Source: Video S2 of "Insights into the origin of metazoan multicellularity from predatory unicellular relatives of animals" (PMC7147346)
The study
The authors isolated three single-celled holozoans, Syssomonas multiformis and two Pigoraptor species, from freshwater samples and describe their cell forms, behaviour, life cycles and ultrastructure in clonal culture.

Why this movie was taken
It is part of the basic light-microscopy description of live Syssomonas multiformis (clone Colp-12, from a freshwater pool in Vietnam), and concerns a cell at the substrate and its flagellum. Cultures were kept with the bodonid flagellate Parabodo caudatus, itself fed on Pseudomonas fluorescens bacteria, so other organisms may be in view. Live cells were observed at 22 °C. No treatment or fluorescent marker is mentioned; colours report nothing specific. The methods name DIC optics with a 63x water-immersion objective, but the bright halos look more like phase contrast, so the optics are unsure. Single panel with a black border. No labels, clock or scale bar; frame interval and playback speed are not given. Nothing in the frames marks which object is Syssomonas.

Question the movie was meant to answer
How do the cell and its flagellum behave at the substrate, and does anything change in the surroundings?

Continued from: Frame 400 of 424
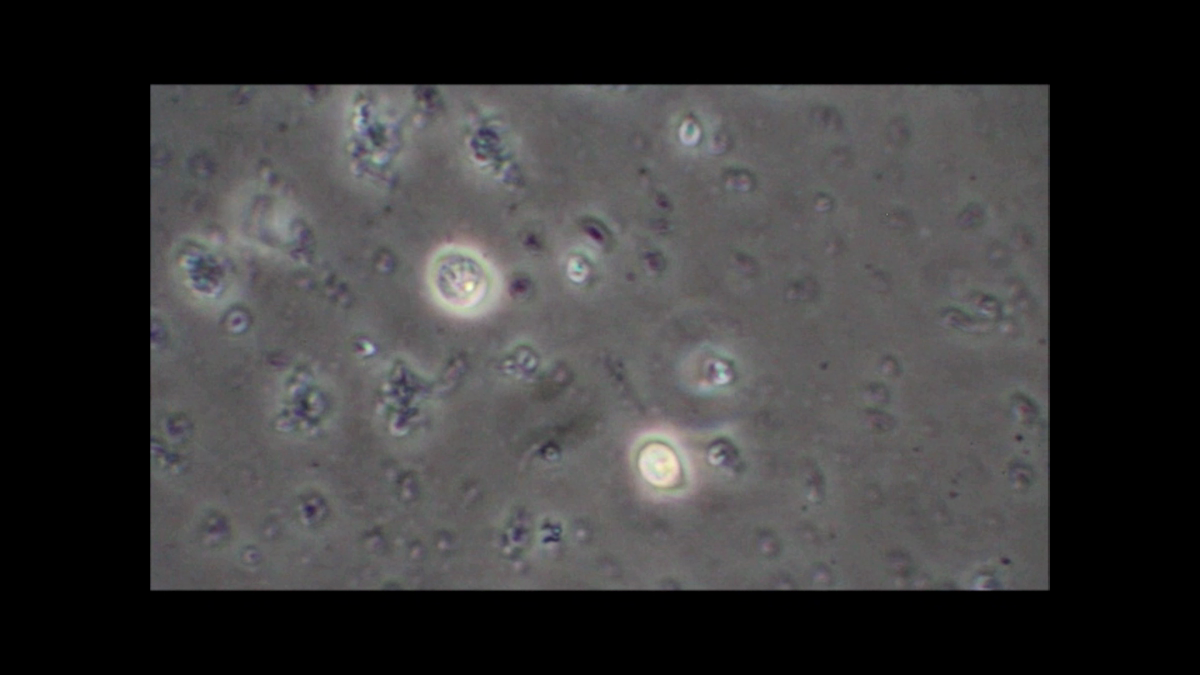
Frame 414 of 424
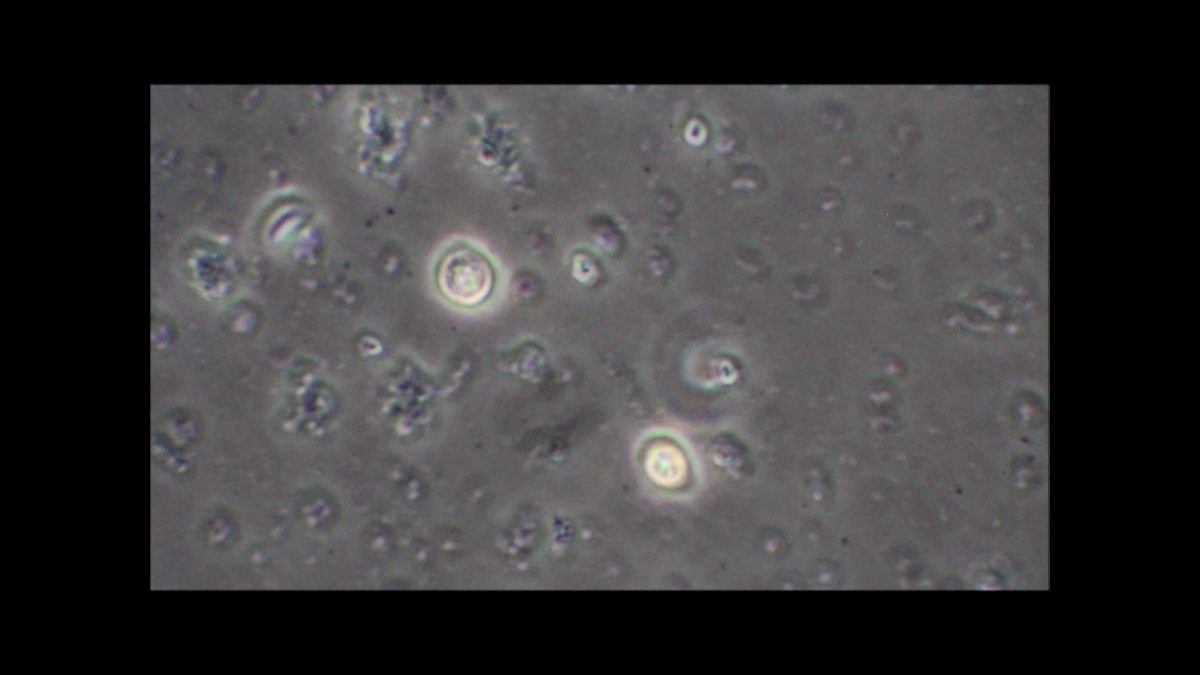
The crescent cell, probably Parabodo, recovers its posture at once and then pivots slowly beside its bacterial clump. Its pale blur becomes a dark, nearly upright crescent in one step while the bacteria stay sharp, so the earlier blur was probably a brief roll, tip or fast movement and not a lasting lift from the glass. The body then leans over steadily by roughly 40° without leaving its spot, which suits flagella working against a cell lightly held near the film, though none is resolved. Its late change to a bright, dark-edged spindle comes with refocusing and is probably mostly optical.

The larger rounded cell is still beating: once the field steadies, its long flagellum shows with bends that shift from frame to frame, now pointing past the branched bacterial chain toward the smaller cell's side. Refocusing then turns its granular contents into a paler disc, so nothing shows internal movement. Both rounded cells stay settled, and the smaller one's flagellum is not clearly resolved. The floating body moves only with the slide of the whole field, by 1 to 2 µm, so nothing visible is being carried by the beat.

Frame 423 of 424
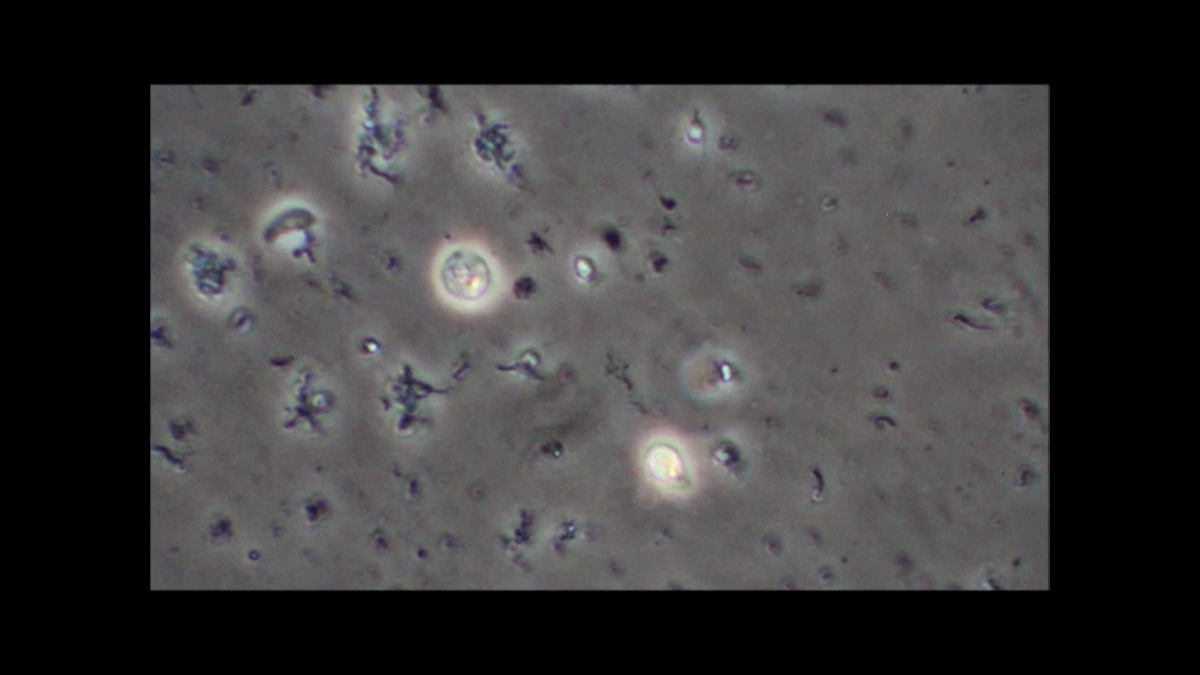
The crescent cell, probably Parabodo, is still rocking and pivoting beside its bacterial clump as the movie ends. It fades to a broad, pale form, briefly returns as a steeper spindle, and pales again while the film stays equally blurred, so these changes are probably rolling or tipping. It then leans steadily toward level and ends as an arched crescent over the small pale body. Refocusing explains its late darkening and sharper edge, but not the change of angle.

Both rounded cells stay settled. The smaller cell's flagellum shows faintly for a few frames, sloping away below it, then is lost. The larger one's bright granule returns to view on its earlier side as focus changes, so its contents need not have moved; its flagellum cannot be read through the refocusing. The floating body barely moves, and the bacteria sharpen in place.

Across the movie, then, the larger cell, the stronger Syssomonas candidate, beats a long flagellum fast and steadily while rocking on the spot, and its beat direction swings round by about a quarter turn or more. The smaller cell bends a long flagellum slowly and intermittently. A pumped current remains possible but undemonstrated.

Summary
*Syssomonas* is a predatory flagellate. Dynein bends its flagellum by sliding microtubule doublets, so the beat can propel a free cell or move water past a held one. Here two rounded cells stay settled throughout, and both carry a flagellum. The larger, about 10 µm wide, beats a faint flagellum of at least 25–30 µm through most of the movie (clearest in frames 71–90, 172–208, 240–269 and 351–386). Its body rocks by 0.3–0.4 µm about once every three to four frames. The beat first points toward a small tapered flagellate and a clump, and by frames 340–408 has swung round by about a quarter turn or more. The smaller cell's flagellum is easier to see but slower: it holds an arc or line for several frames, then is lost, from frames 5–16 to 415–417. A crescent cell, probably *Parabodo*, pivots and rolls around bacterial clumps, nears a second cluster by frame 315 and returns by frame 330. The tapered flagellate creeps about 12 µm to its clump by frame 240, then lets go and comes back. The joint shift after about frame 388 is stage or slide movement. No cell is seen feeding, dividing or swimming off as a *Syssomonas*.

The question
Largely, for the cell and flagellum. The larger cell stays at one spot and rocks with a regular beat, as expected of a lightly attached flagellate. If the movie plays at natural speed with about 25 new pictures a second, the beat is near 8 per second, but with three views per cycle it could be faster. The attachment point is not resolved. The surroundings answer only tentatively. One floating body comes about 45 µm nearer the smaller cell between frames 119 and 388, and a few particles between the two cells slip 4–7 µm the same way in frames 172–208 and 240–272. Elsewhere, particles jitter without direction. The tapered body is no good tracer, because it has its own filaments and ends near where it began. Other attached flagellates are known to make feeding currents with the flagellum (PMC12423646); here a current is possible, not demonstrated.

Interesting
1. Two neighbouring cells use their flagella very differently: one beats fast and rocks, the other bends slowly or pauses. They may be in different states, such as active pumping and rest, or be different kinds of cell. The difference is clear, its cause unknown. High-speed video of identified cells, fed and starved, would separate these.

2. The larger cell's beat direction swings round, and the tapered flagellate leaves its clump at about the same time. The cell may turn on its attachment, and the moving fan may disturb or carry the flagellate. The turn is fairly sure, the link a guess. Inert beads tracked at high frame rate around beating cells, still cells and empty glass would test the flow.

3. The smaller cell is round in frames 1 and 119 and plainly oval by frames 315–388, longest toward the side where its flagellum lies. It could be rolling, or changing shape before swimming or becoming amoeboid. I am fairly sure of the outline change and unsure of its cause. Fixed-focus time-lapse or z-stacks with a membrane dye would tell.

